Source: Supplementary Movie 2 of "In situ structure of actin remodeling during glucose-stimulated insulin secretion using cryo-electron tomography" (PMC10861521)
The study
The authors use fluorescence microscopy and cryo-electron tomography to examine actin filaments, microtubules and insulin secretory granules in pancreatic β-cells (the rat INS-1E line and rat primary β-cells) at low glucose and after high-glucose stimulation.

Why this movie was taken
It is the live-cell recording of rat primary β-cells, a companion to a similar INS-1E movie. Cells carry plasmids marking actin filaments (LifeAct-EGFP, green) and insulin secretory granules (NPY-mCherry, red; labelled "Insulin" in the frames). TIRF microscopy at 37 °C shows only a layer about 120 nm thick at the ventral membrane, the membrane touching the culture surface. Cells were kept in 2.8 mM glucose before stimulation with 16.7 mM glucose. One panel. The printed clock runs from -50 to 2100 s, about 5 s per frame if evenly spaced; glucose is stated to be added 55 s into recording, so clock zero is probably about then. The printed scale bar is 10 µm (the written description says 5 µm).

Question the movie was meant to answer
Do the granule and actin signals near the ventral membrane change after high glucose is added, and if so, when and how?

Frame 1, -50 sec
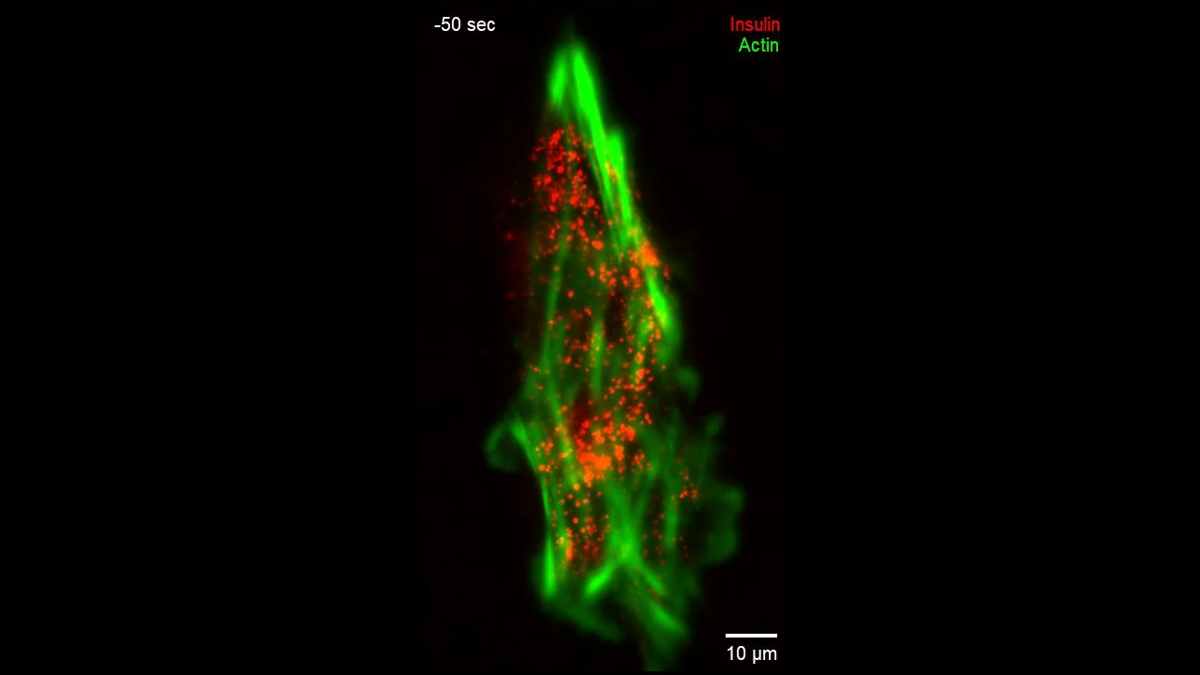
Before the sugar arrives, this rat β-cell is at rest in 2.8 mM glucose, with a stock of insulin granules already at its ventral membrane, held among thick actin bundles. From other work, glucose metabolism raises ATP, closes K-ATP channels and depolarises the membrane; calcium then enters and triggers granule fusion, first from granules near the membrane and later from recruited ones. Cortical actin is thought to act both as a barrier to granules and as a track or scaffold, and glucose to remodel it. The step to 16.7 mM tests whether both layers change together.

LifeAct shows long, stress-fibre-like bundles running along the cell and ending in bright, tapered tips at its margins, probably at focal adhesions, while thin, fainter sheets at the edges look like lamellipodia. NPY-mCherry marks many separate granules and a few dense clusters, mostly in the spaces between bundles and largely absent from the brightest bundles and edge sheets. That fits actin limiting where granules can sit, though one frame cannot show it. TIRF reports only granules close to the membrane, not whether they are docked or primed. The cell is about 120 µm long by the printed bar but about 60 µm if that bar is really 5 µm; the smaller value suits a spread β-cell and the width of its granule spots better, though closely joined neighbours remain possible.

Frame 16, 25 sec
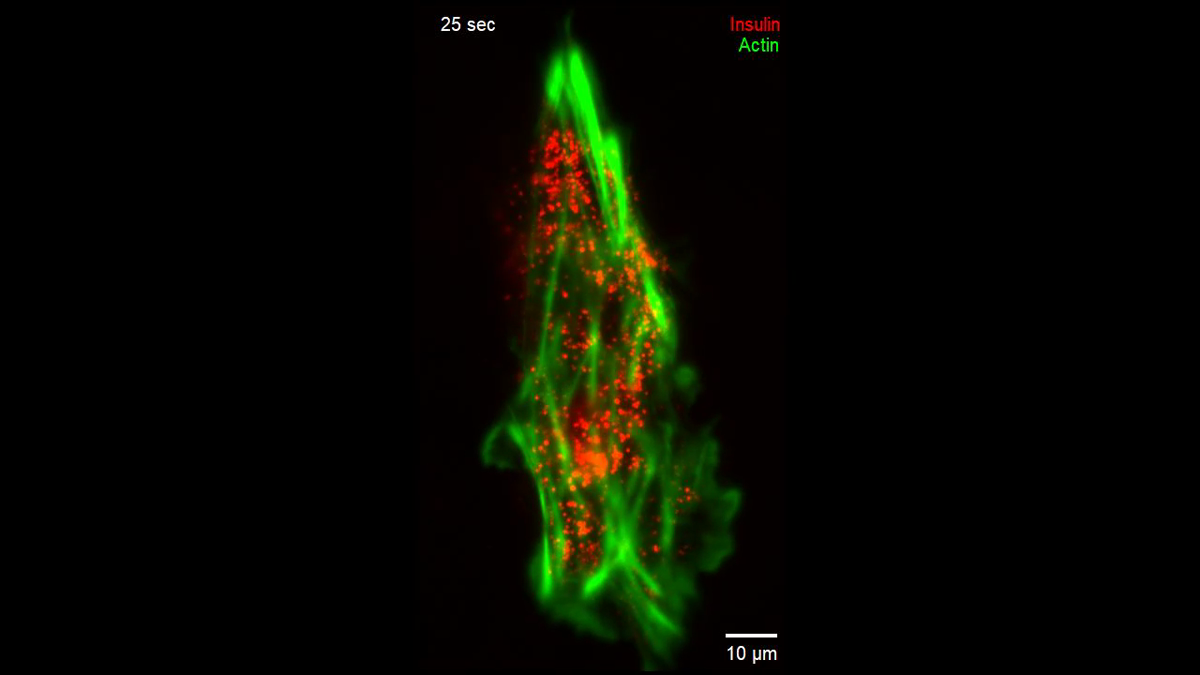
The β-cell keeps its granules restless within a nearly fixed actin framework, but 25 s after the probable glucose addition its ventral NPY-mCherry signal is already creeping up, by about 4%, chiefly in the upper group and the dense lower cluster. The whole specimen jumps sideways by about half a micrometre (printed bar) between 0 and 5 s, as expected when solution is added, which supports clock zero as the addition. The rise begins at that disturbance, so more granules at the membrane and a slight shift of the cell toward the glass cannot be separated. In other β-cell studies glucose usually takes a minute or more to raise calcium, so this is early for triggered recruitment.

Granules in the middle of the cell change neighbours within seconds, and did so before clock zero. In other β-cells most granules near the membrane stay there under a second (PMC9478610), so this shuffling probably mixes short motor-driven runs, tethered jiggling and exchange with deeper cytoplasm; single fusions could be missed.

The thick bundles keep their anchored tips, as expected of stable, tensioned fibres, while the edge sheets reshape slightly. A faint LifeAct haze between the upper bundles strengthens a little, but it was rising before zero. Some granules lie along the thinner bundles, so actin is not simply excluding them.

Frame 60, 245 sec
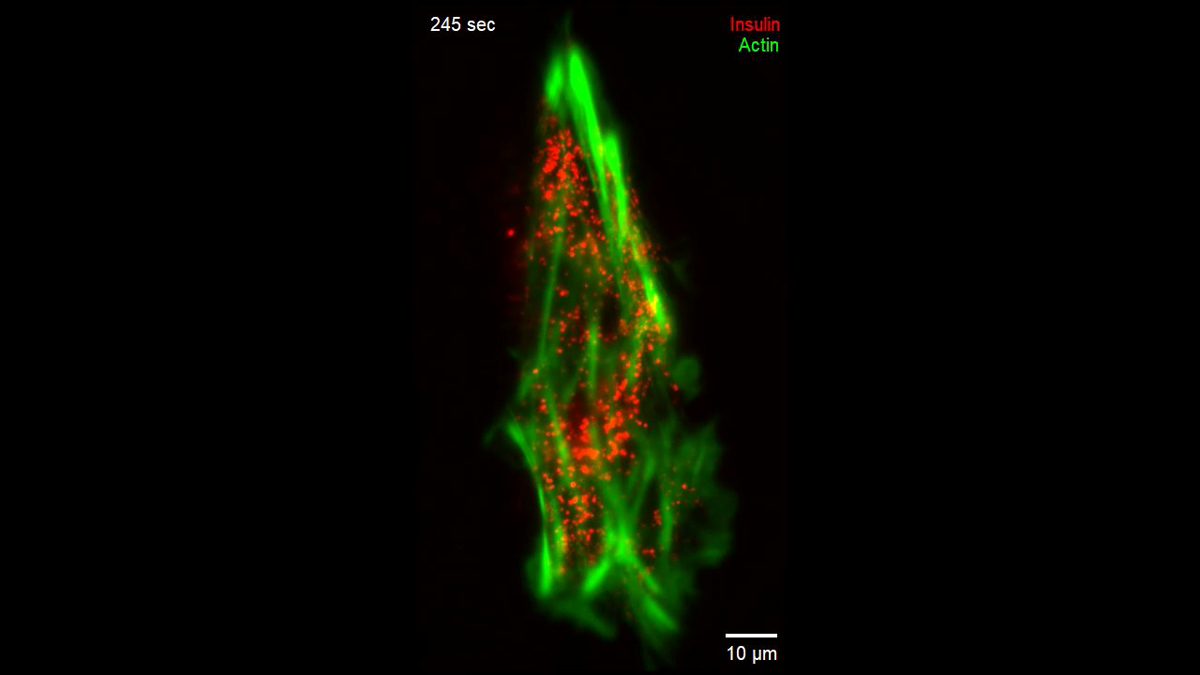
The β-cell is now within the window when first-phase secretion would be expected, and its ventral NPY-mCherry signal has crested and subsided: it peaks about 5% above rest near 45 s, returns to the resting level by about 120–150 s and is slightly lower at 245 s. The dense lower cluster gives the clearest loss, loosening from about a minute onward and losing about a fifth of its signal, so separate granules and gaps appear where it had merged. Granules also thin along the upper part of the margin-side bundle, a trend already under way before clock zero, while those at its lower tip become slightly denser, so some of this is probably movement along the bundle.

Dispersal, withdrawal deeper into the cell and fusion could each loosen the cluster. Fusion would empty NPY-mCherry from a granule, but at this spacing no disappearance can be assigned to it, and some bleaching may add. The brief early rise is too small and too close to the addition to call a recruitment wave.

LifeAct bundles keep their anchored ends. A diffuse actin haze beside the upper part of the long left fibre brightens until about 100 s, then fades, so finer ventral actin does change transiently. The looped sheet at the left margin folds away and the right lamella changes contour, probably ordinary lamellipodial turnover.

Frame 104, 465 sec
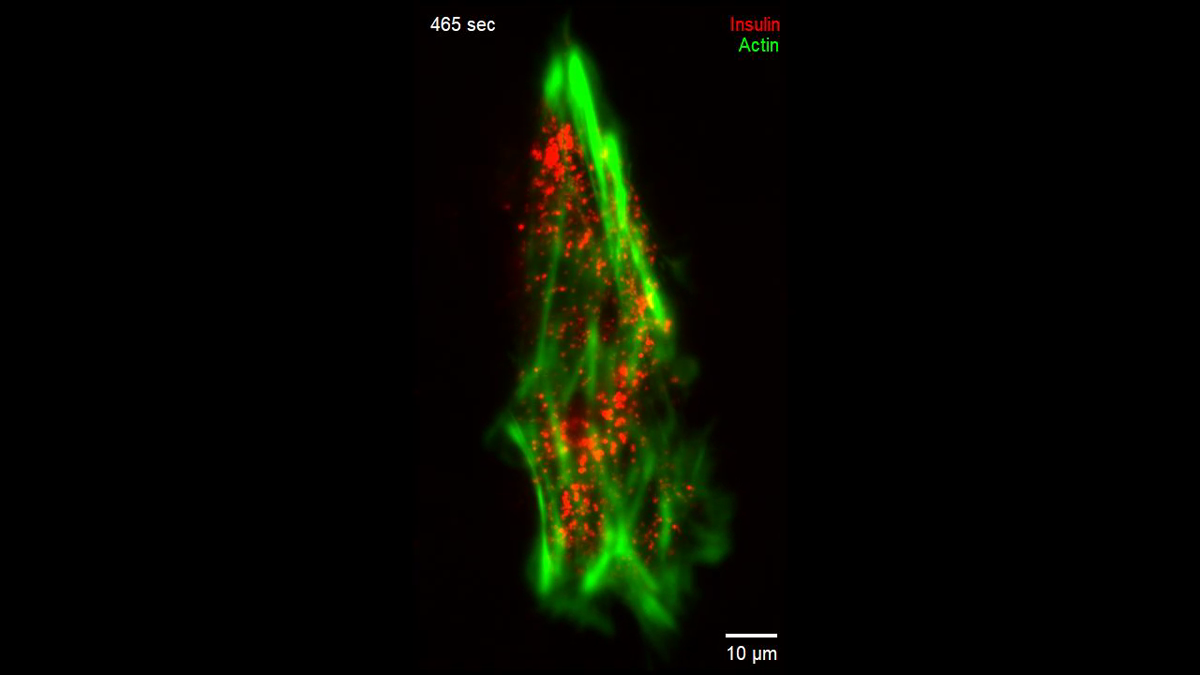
The β-cell is now regrouping its ventral granules rather than uniformly emptying or refilling the pool. In the lower half, the belt of closely packed NPY-mCherry granules breaks up, and from about 390 s its granules sit in separate clumps with clearer gaps between them. The upper group, spread out at 245 s, gradually condenses into a dense patch toward the left margin, while the middle of the cell becomes sparser. Local clustering with some loss elsewhere would fit this, probably through motor transport and tethering. Clumps could be several granules too close to resolve, and fusion or withdrawal could open the gaps; neither can be assigned here.

LifeAct shows the thick bundles still anchored in place, so the regrouping does not require their disassembly. Edge sheets at the right thin and change contour modestly, which may be ordinary turnover. A few granules remain among the thin bundles of the right lobe, and others gather at the lower tip of the margin-side bundle, again arguing against simple exclusion by actin.

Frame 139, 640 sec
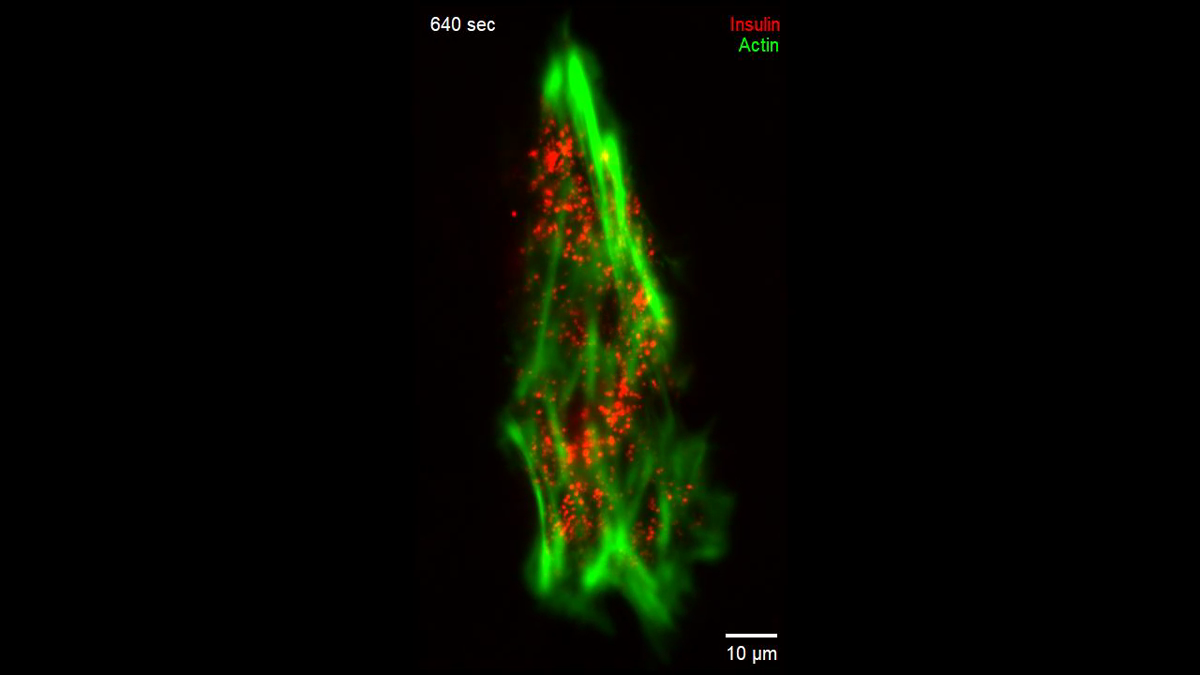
The β-cell is starting to lose ventral granules, about ten minutes into high glucose: NPY-mCherry signal, steady until about 490 s, falls about 8% by 640 s and resolvable granules become slightly fewer. The loss is local. The upper patch loosens progressively from about 500 s and gives up about a quarter of its signal, so the condensation noted earlier was reversible, and the basal granules dim too, while the granules below the upper patch and in mid-cell are maintained. Fusion, withdrawal from the membrane and bleaching could each contribute, but a loss that starts after a plateau and spares some sites is not simple bleaching.

In mid-cell, granules beside the actin-poor gap draw into a tighter group by about 610 s, while those at the lower tip of the margin-side bundle become less crowded; short-range transport and transient tethering could explain this. The diffuse NPY-mCherry haze in the gap is probably cargo slightly deeper in the cell.

LifeAct bundles stay anchored, but diffuse actin on the inner side of the upper margin bundle brightens by about a third while granules there do not increase. That suggests local ventral actin assembly rather than the membrane simply settling closer. The small left-margin sheet retracts and the rounded right-margin protrusion shrinks, consistent with continuing edge turnover.

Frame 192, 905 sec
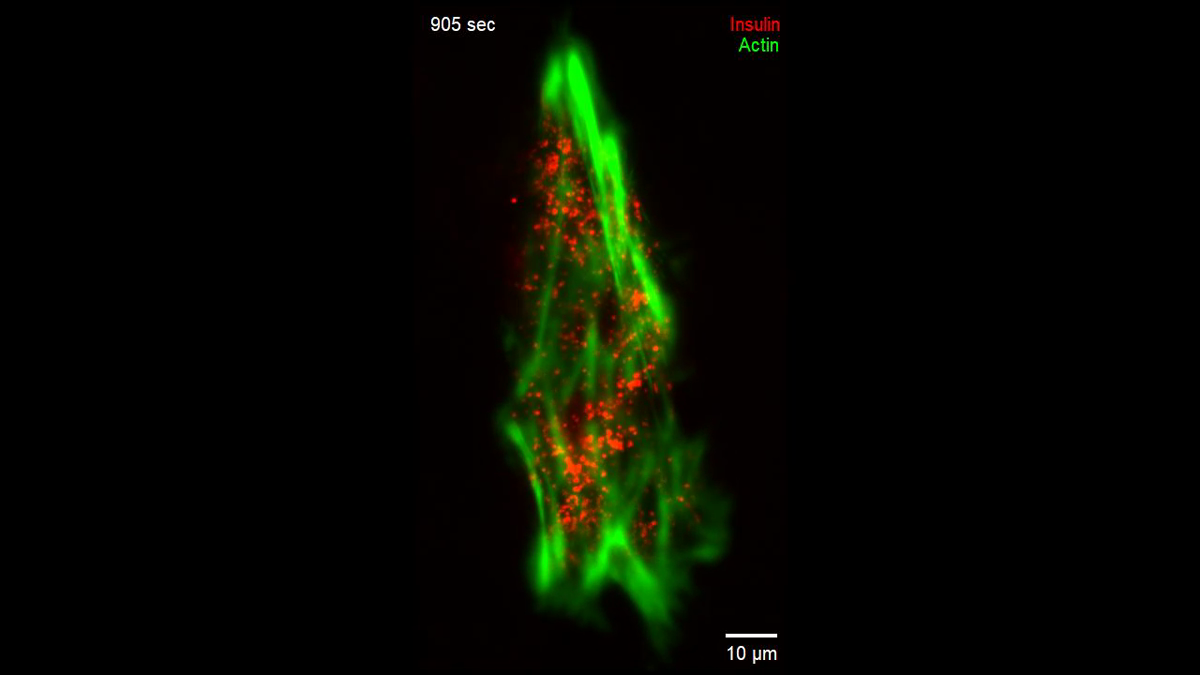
The β-cell is drawing granules in its lower half back together, so the breakup seen at 465 s has partly reversed, even as its whole ventral pool falls by another 7% or so. The mid-cell NPY-mCherry group spreads toward the base from about 730 s. By 815 s it meets the lower clumps, and by 905 s these form a nearly continuous, crowded band beside the actin-poor gap, leaving the original mid-cell site thinner. The lower site gains while the mid-cell site loses, which suggests transport along the membrane, probably by motors on microtubules, which are not labelled here; arrival from deeper cytoplasm could contribute.

Elsewhere the pool thins: the upper patch breaks into smaller groups, and granules in the right lobe become fewer and dimmer by 860–905 s. A bright spot on the margin-side bundle fades over more than a minute after about 720 s, too slowly to read as a single fusion; its cargo more likely moved off or deeper.

The upper bundle ends stay put, but the cell begins to draw in at its base: the basal sheet shrinks and the two basal bundle ends shift toward the cell body by up to about 1 µm (printed bar). Some basal adhesions are therefore probably sliding or turning over, yet no bundle breaks down at the sites where granules regroup.

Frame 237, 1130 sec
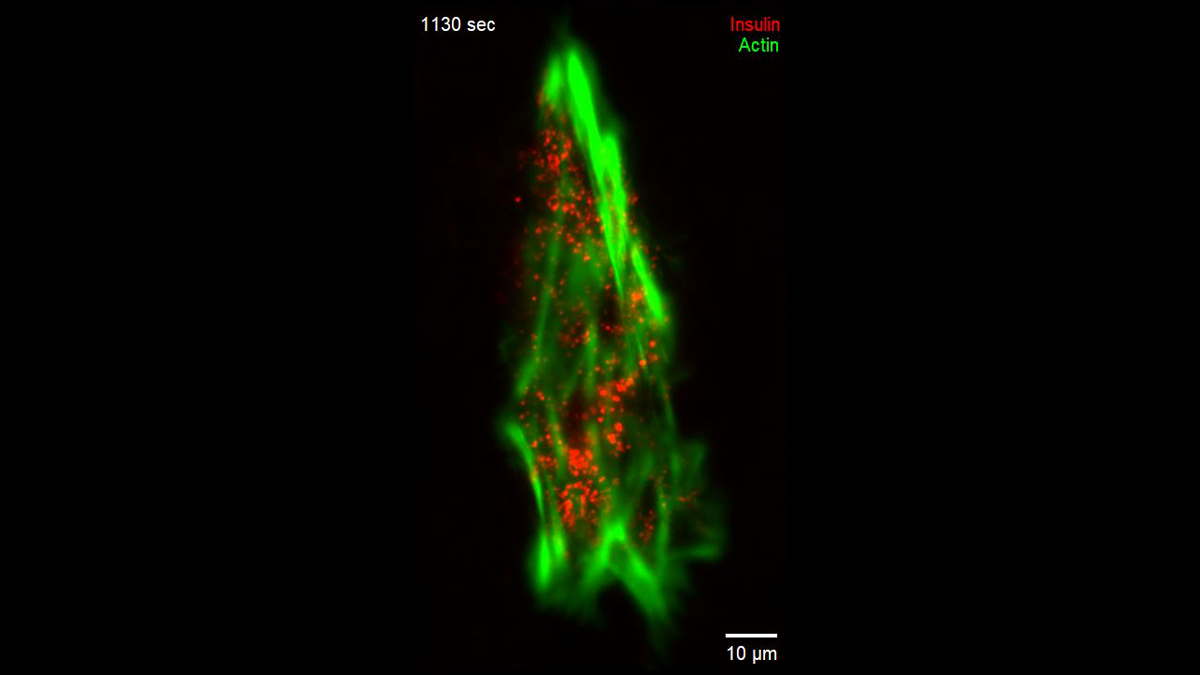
The β-cell is splitting its lower granule band again, so the gathering seen at 905 s was temporary, and it is starting to place granules at a new site near its tip. From about 1015 s NPY-mCherry rises around the small tip bundle, where it had stayed low throughout, and by 1130 s it has about doubled there. The unchanged LifeAct signal of that bundle argues against the tip merely settling closer to the glass. Secretion sites in other β-cells often lie near adhesions (PMC10250740), but fusion is not visible here.

From about 980 to 1055 s the bridge across the lower band opens, leaving a compact basal clump and a separate diagonal string beside the actin-poor gap. Bridging granules probably moved into either group, though fusion or withdrawal could also remove them. The pool as a whole loses a further 6% or so, while clumps stay bright and the tip gains, so uniform bleaching alone is a poor explanation. A dim, blurred mid-cell group is probably cargo sitting slightly deeper.

LifeAct also brightens diffusely across the upper body between the long left fibre and the margin-side bundle, by about a fifth to two-fifths after 1000 s, without a matching rise in granules there; local ventral actin assembly is the likeliest reading. The right lamella draws in slightly.

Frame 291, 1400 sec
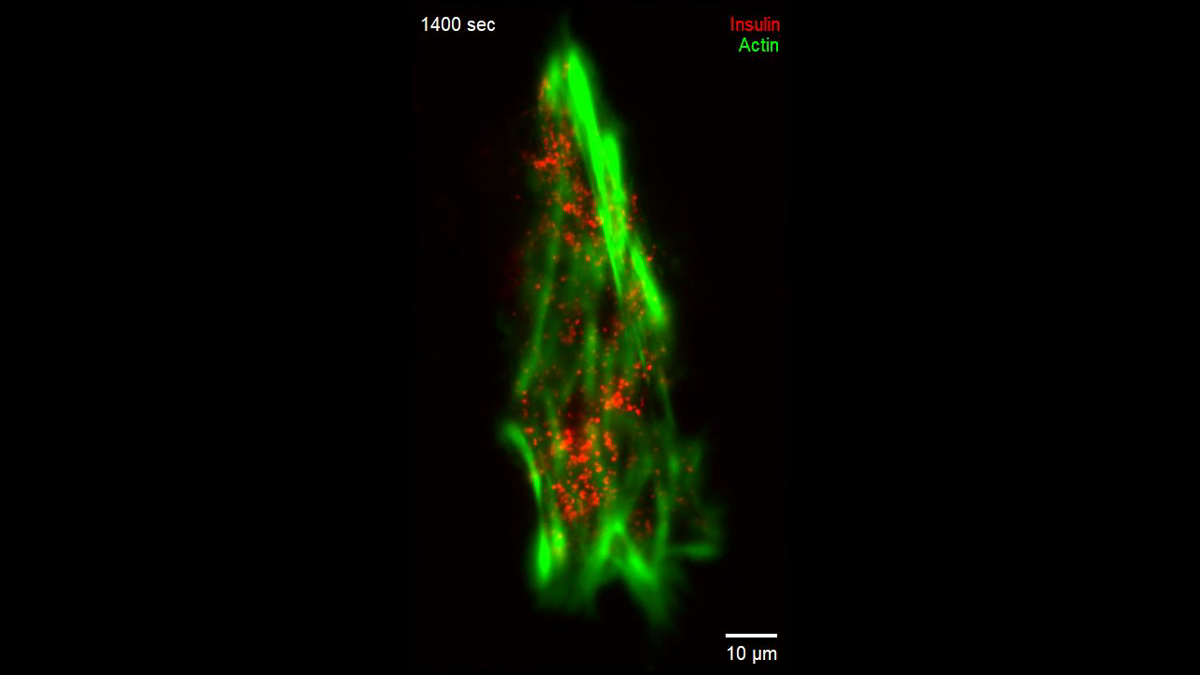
The β-cell keeps loading granules into its tip while it again redistributes its lower granules, and the net loss of ventral signal levels off from about 1250 s. NPY-mCherry around the small tip bundle rises by a further 60%, and granules now line its outer edge. Only after granules had begun to arrive does that bundle's LifeAct start to fade, so local disassembly may be making room for more, but it cannot have started the arrival.

From about 1220 s, basal granules spread up along the actin-poor gap. By 1310 s they approach the diagonal string's lower granules, and by 1355–1400 s the string's upper granules form a compact cluster. Such slow regrouping fits short motor-driven moves and transient tethering better than a burst of fusion, although single fusions could be missed. Granules near the lower tip of the margin-side bundle become fewer and dimmer, while the upper patch gathers toward its outer edge. Arrivals and losses now nearly balance, and continued bleaching alone would not give this plateau.

The cell draws in further at its base: the basal sheet shrinks and the basal bundle ends slide about 1–1.5 µm (printed bar) toward the body. The lower-left bundle thins at its waist while its basal end stays bright, as expected of fibres contracting or shedding mid-segment filaments.

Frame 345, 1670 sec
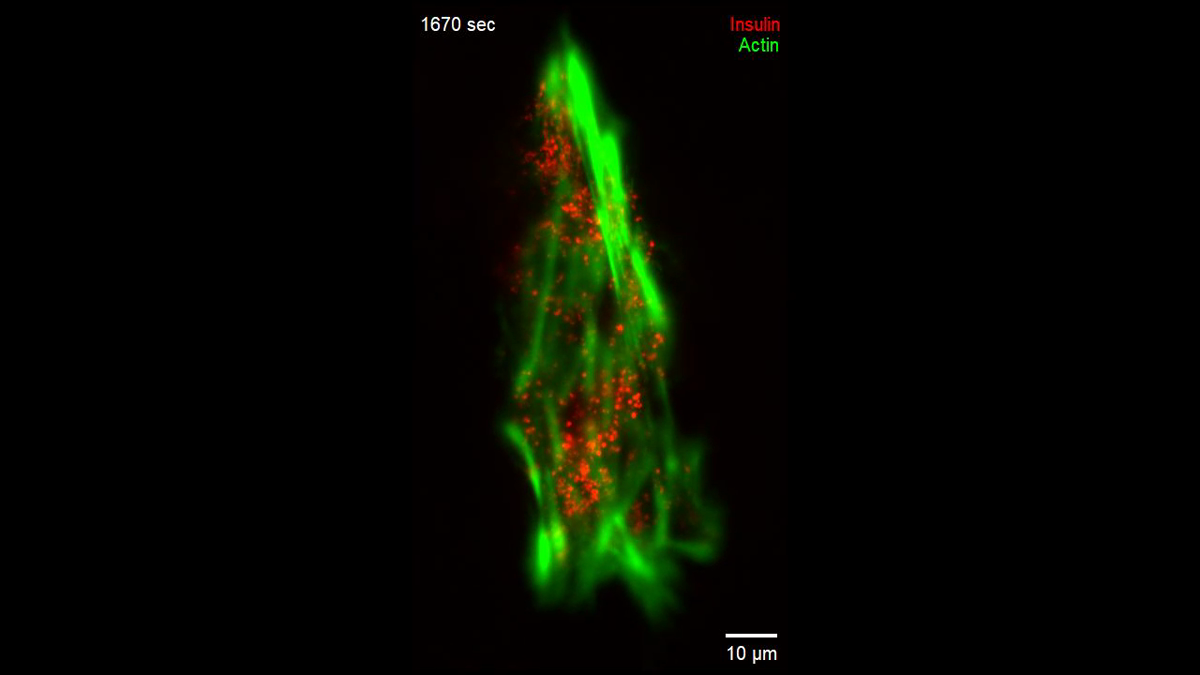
The β-cell is rebuilding the diagonal granule string that had come apart by 1400 s, so its lower pool again switches between recurring arrangements, and its tip goes on gaining granules. The compact mid-cell NPY-mCherry cluster holds until about 1580 s, then loosens and stretches toward the base. Granules appear along the inner side of the actin-poor gap, and by 1670 s they nearly link the cluster to the basal clump. Returning to the same route suggests a persistent track or set of tethering sites, probably microtubules, though they are unlabelled here.

Granules also become more numerous just below the lower tip of the margin-side bundle, partly reversing the earlier thinning, so that loss was not simply bleaching. The upper patch spreads toward the cell's tip, while a blurred group between the lower-right bundles probably lies slightly deeper. Total NPY-mCherry stays level, as balanced loss and resupply would give.

The large margin-side bundle stays fixed, but the small tip bundle loses about a tenth of its LifeAct as NPY-mCherry beside it rises by about a third, and the V-shaped basal bundle dims and draws inward. Nearly half an hour into high glucose the cell therefore remodels selected bundles, and at the tip this coincides with granule gain; elsewhere granules regroup without matching actin loss.

